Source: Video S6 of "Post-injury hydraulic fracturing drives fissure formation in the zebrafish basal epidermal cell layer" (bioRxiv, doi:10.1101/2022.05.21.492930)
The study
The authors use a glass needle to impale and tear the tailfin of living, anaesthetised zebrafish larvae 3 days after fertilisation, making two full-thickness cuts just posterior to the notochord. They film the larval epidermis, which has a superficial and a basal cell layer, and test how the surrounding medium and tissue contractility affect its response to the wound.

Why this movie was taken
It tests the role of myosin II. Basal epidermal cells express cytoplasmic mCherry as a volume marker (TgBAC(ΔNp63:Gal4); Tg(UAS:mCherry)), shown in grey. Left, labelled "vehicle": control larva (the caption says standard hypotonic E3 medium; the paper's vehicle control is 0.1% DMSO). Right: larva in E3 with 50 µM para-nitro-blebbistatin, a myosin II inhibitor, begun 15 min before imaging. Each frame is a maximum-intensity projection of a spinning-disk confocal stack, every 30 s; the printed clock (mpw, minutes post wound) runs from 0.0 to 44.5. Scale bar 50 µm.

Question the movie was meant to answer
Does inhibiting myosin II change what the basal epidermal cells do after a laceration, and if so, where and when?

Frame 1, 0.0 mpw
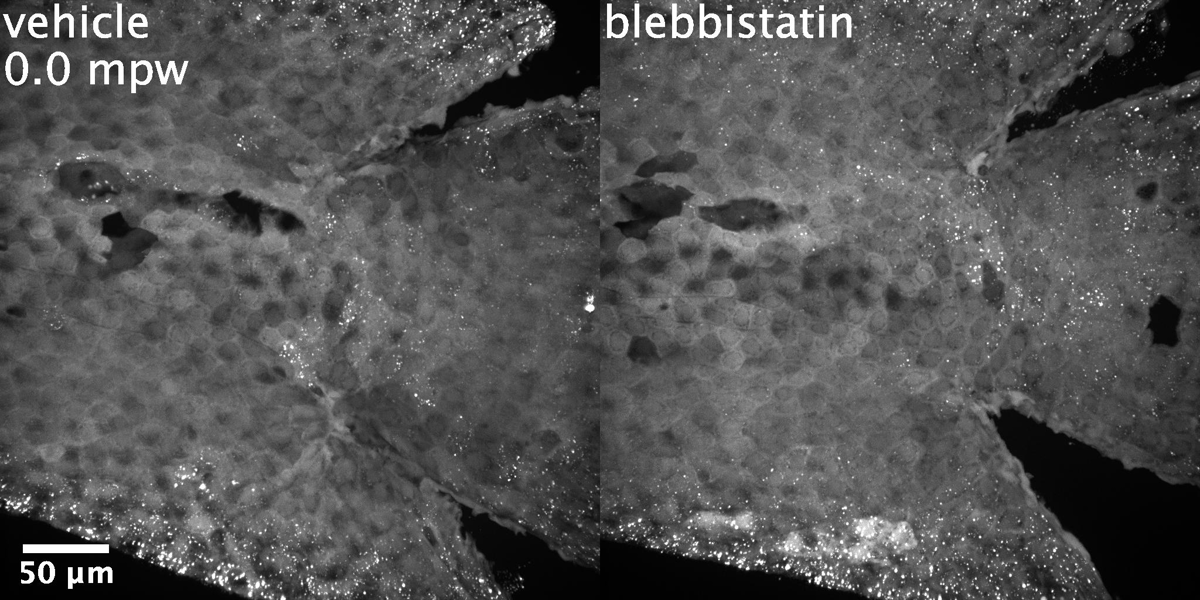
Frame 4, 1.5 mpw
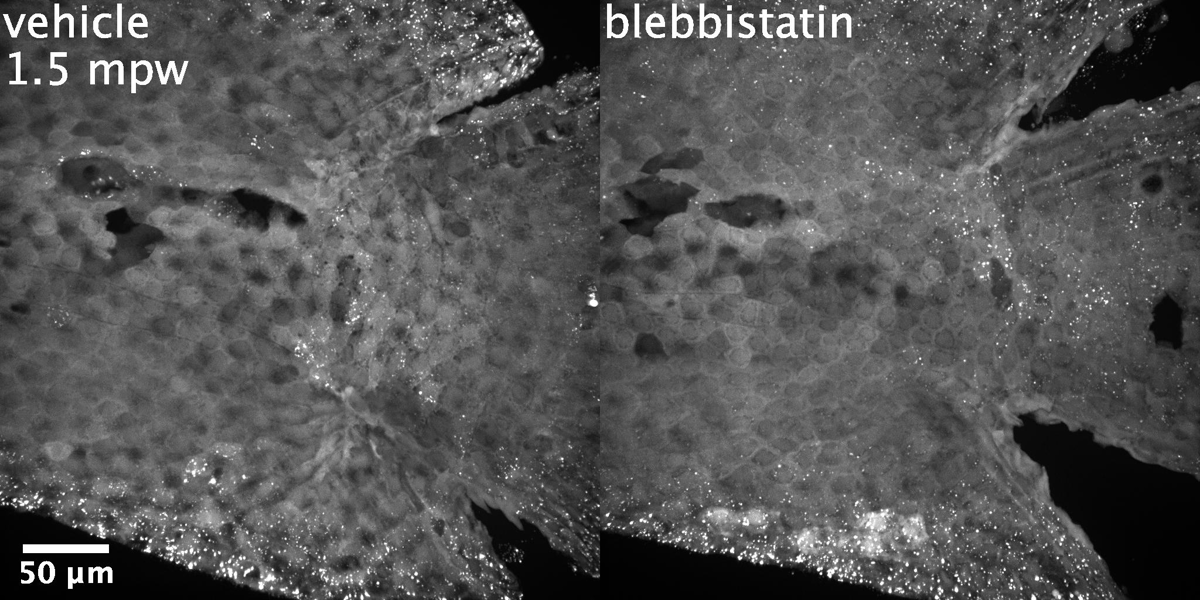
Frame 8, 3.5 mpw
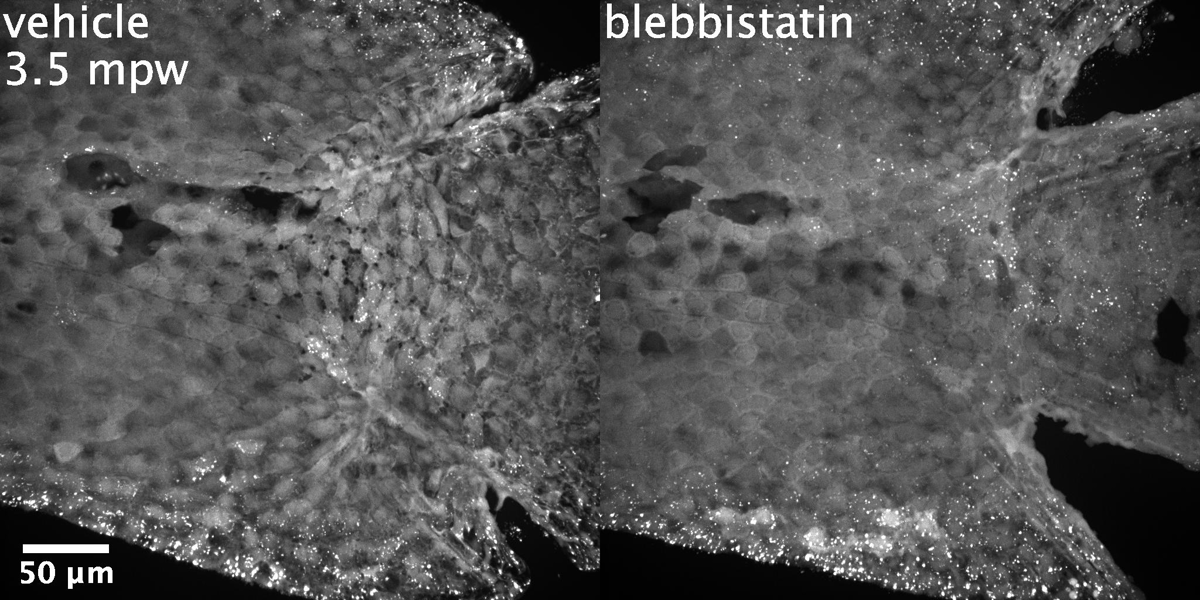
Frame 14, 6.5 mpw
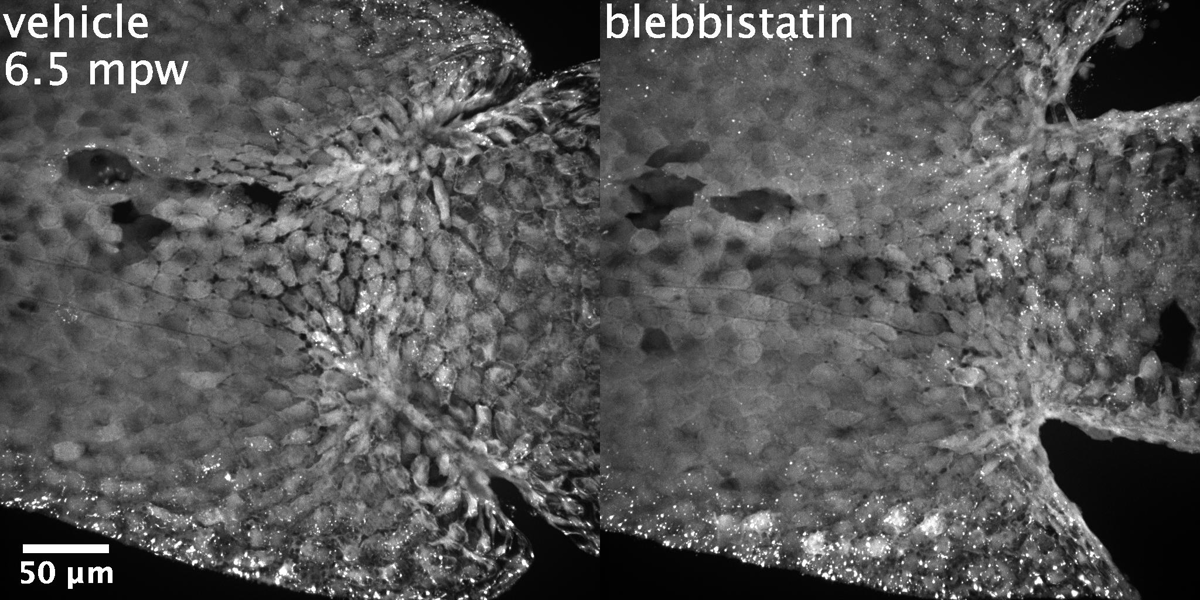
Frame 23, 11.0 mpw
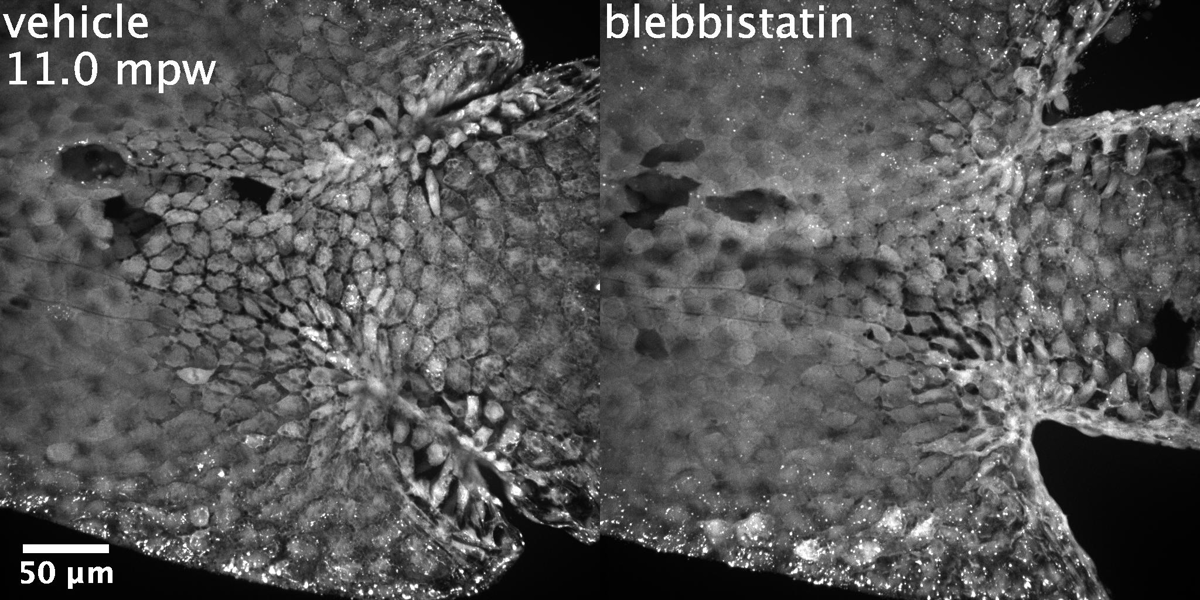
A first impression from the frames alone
The flap margin pulls inward for the whole movie under inhibition, possibly creating the stalked cells. The notes treat the treated cuts as simply staying open. By eye, the distance from the dark patch to the lip beneath it falls from about 85 µm at 0.0 mpw to 60-65 µm at 8.5-16.5 mpw and about 35 µm at 44.5 mpw. The patch barely moves dorsoventrally. The lip rotates from sloping away to nearly horizontal or slightly reversed, so the gape angle roughly doubles (about 40 to 80 degrees). The shrinking strip is where bulky cells on thin necks appear. Inference: the stalks may come from an edge retracting or curling into a row of tethered cells, rather than from failed rear retraction. Continued retraction with myosin II inhibited would point to matrix or actinotrichia recoil, swelling, or residual contractility. Rolling of the edge out of the plane is an alternative.

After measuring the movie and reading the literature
Cut edge moves in while cells move out
In the one zebrafish larva filmed with a myosin II blocker, the tail flap narrowed by about 27 µm at mid-flap in the first six minutes while labelled spots just inside its cut edges moved outward, most later motion was the whole flap drifting, and stalk-like cells were also seen in both untreated flaps, so the drug is not needed for them.

The limits come first. There is one treated larva, seen only as projections. Rolling of the edge, the layer that moves, the state of myosin and the role of fluid cannot be tested here, and stalks were judged by eye, not counted.

The reader saw the lower lip of the treated flap draw toward a dark patch through the whole movie, and suggested that this makes the stalked cells. The geometry is partly right. Distance from patch centroid to lip falls from 86 to 54 µm and the gape grows from 30 to 68 degrees. The timing is not as described: two thirds of the shortening is over by 6.5 min, and mid-flap width falls from 226 to 199 µm by then and is still 198 µm at 27 min. Further from the hinge, a slow extra 11 µm is lost. Later, puncta across the flap travel dorsally by 18-31 px, against 38 px at the rim, so most late motion is the flap moving as a whole. The quoted 35 µm endpoint reflects a patch that doubles in area.

The early phase is more informative. While both lips move inward, 39 tracked puncta in four bins just inside them have median motions outward of about 8-11 µm in 3.5 min; the middle (27 tracks) stays still. The five outermost tracks do not follow this pattern, and the ventral strip lengthens slightly before it shortens by 15-45%. Basal cells advancing on an incoming margin is the likely reading, since this laboratory described such migration in untreated lacerations, but the spots could also be carried over a rolling rim.

Stalked cells appear as this convergence ends, at about 4.5-6.5 min. Similar cells line the cuts in 2 of 2 hypotonic control flaps, so inhibition is not required. The vehicle flap did not narrow early (278 to 275 µm, extrapolated), which argues both against a shared pull-in and against narrowing being needed for stalks. The isotonic flap narrowed from 142 to 85 µm and recovered with no stalk row at its ventral lip, though gaps were seen near its hinge. In favour of a drug effect, stalks persist to the end only in the treated larva.

The simplest account remains the paper's: external water opens gaps between tethered cells, and under blebbistatin these stay near the wound. Rapid contraction of cut fin edges is known. Figure 5C appears to show this larva, but what I read does not measure its flap. I rate this a modest single case of known behaviours.

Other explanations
1. Edge retraction or curling alone makes the stalks. For: strip 15-45% shorter by 6.5 min, rim brighter, stalks persist only in the treated larva. Against: stalk-like cells in 2 of 2 hypotonic controls, one of which (vehicle) did not narrow early; isotonic flap narrows about 40% without a stalk row at its ventral lip (1 larva, which also lacks the osmotic drive, so this shows only that narrowing is not sufficient). About 0.1 as sole cause, 0.4 as contributor.
2. Tilt or rolling out of plane. For: one-sided late rotation, reversible narrowing in the isotonic flap. Against: outward puncta and a lengthening middle, which uniform tilt cannot give. A rim rolling with puncta carried over it is not excluded. About 0.25 early, 0.5 for the late 7-11 µm.
3. Recoil of matrix or actinotrichia as driver. Untested; fibres were not tracked. About 0.25.
4. Residual myosin II as driver. Untested; 15 min pre-incubation, no readout in this larva. About 0.3.
5. Failed rear retraction of migrating cells. For: stalks persist longer under the drug. Against: similar cells in 2 of 2 controls. About 0.15.

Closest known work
Nearest: PMC3527495 (passages opened). After fin-fold amputation, tissue contracts abruptly with an actomyosin cable assembled by 5-8 min. Same: fast inward pull of a cut fin edge. Differs: 2 dpf, amputation, no myosin inhibitor in the passages read.
PMC7721437 (passages opened): same laceration; basal cells migrate to the wound and stop by 15-20 min while the superficial layer contracts. Same: outward motion. Differs: the flap edge under blebbistatin is not described in passages read.
PMC11361710 (passages opened): contraction at the transected edge; isotonic medium limits burn-induced movement. Differs: no flap or stalks.
Source preprint: near-wound fissures and tethers under blebbistatin.
Left as new: only the measured early convergence in one treated flap. Absence elsewhere is not established; the search covered six queries in open papers.

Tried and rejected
Patch's lower border as ruler: rejected, the patch area doubles. Steady retraction throughout: rejected at mid-flap (199 µm at 6.5, 198 at 27 min), though far from the hinge a slow 11 µm remains. Stalks only under blebbistatin: rejected (2 of 2 controls, by eye). Narrowing as sufficient for a stalk row: rejected on one isotonic flap. My earlier wording that the convergence is general and the strip shortens by half: withdrawn; it is one larva and 15-45% by 6.5 min. Not done: stalk counts, neck lengths, puncta tracking in vehicle or isotonic larvae. Vehicle flow (one column) is mixed early: by 6.5 mpw points starting at y 380-400 and 440-460 shift 5-10 px ventrally, those at 480-520 shift 4-19 px dorsally. Vehicle dorsal lip not measurable after about 11 mpw. One script failed, replaced by a check.

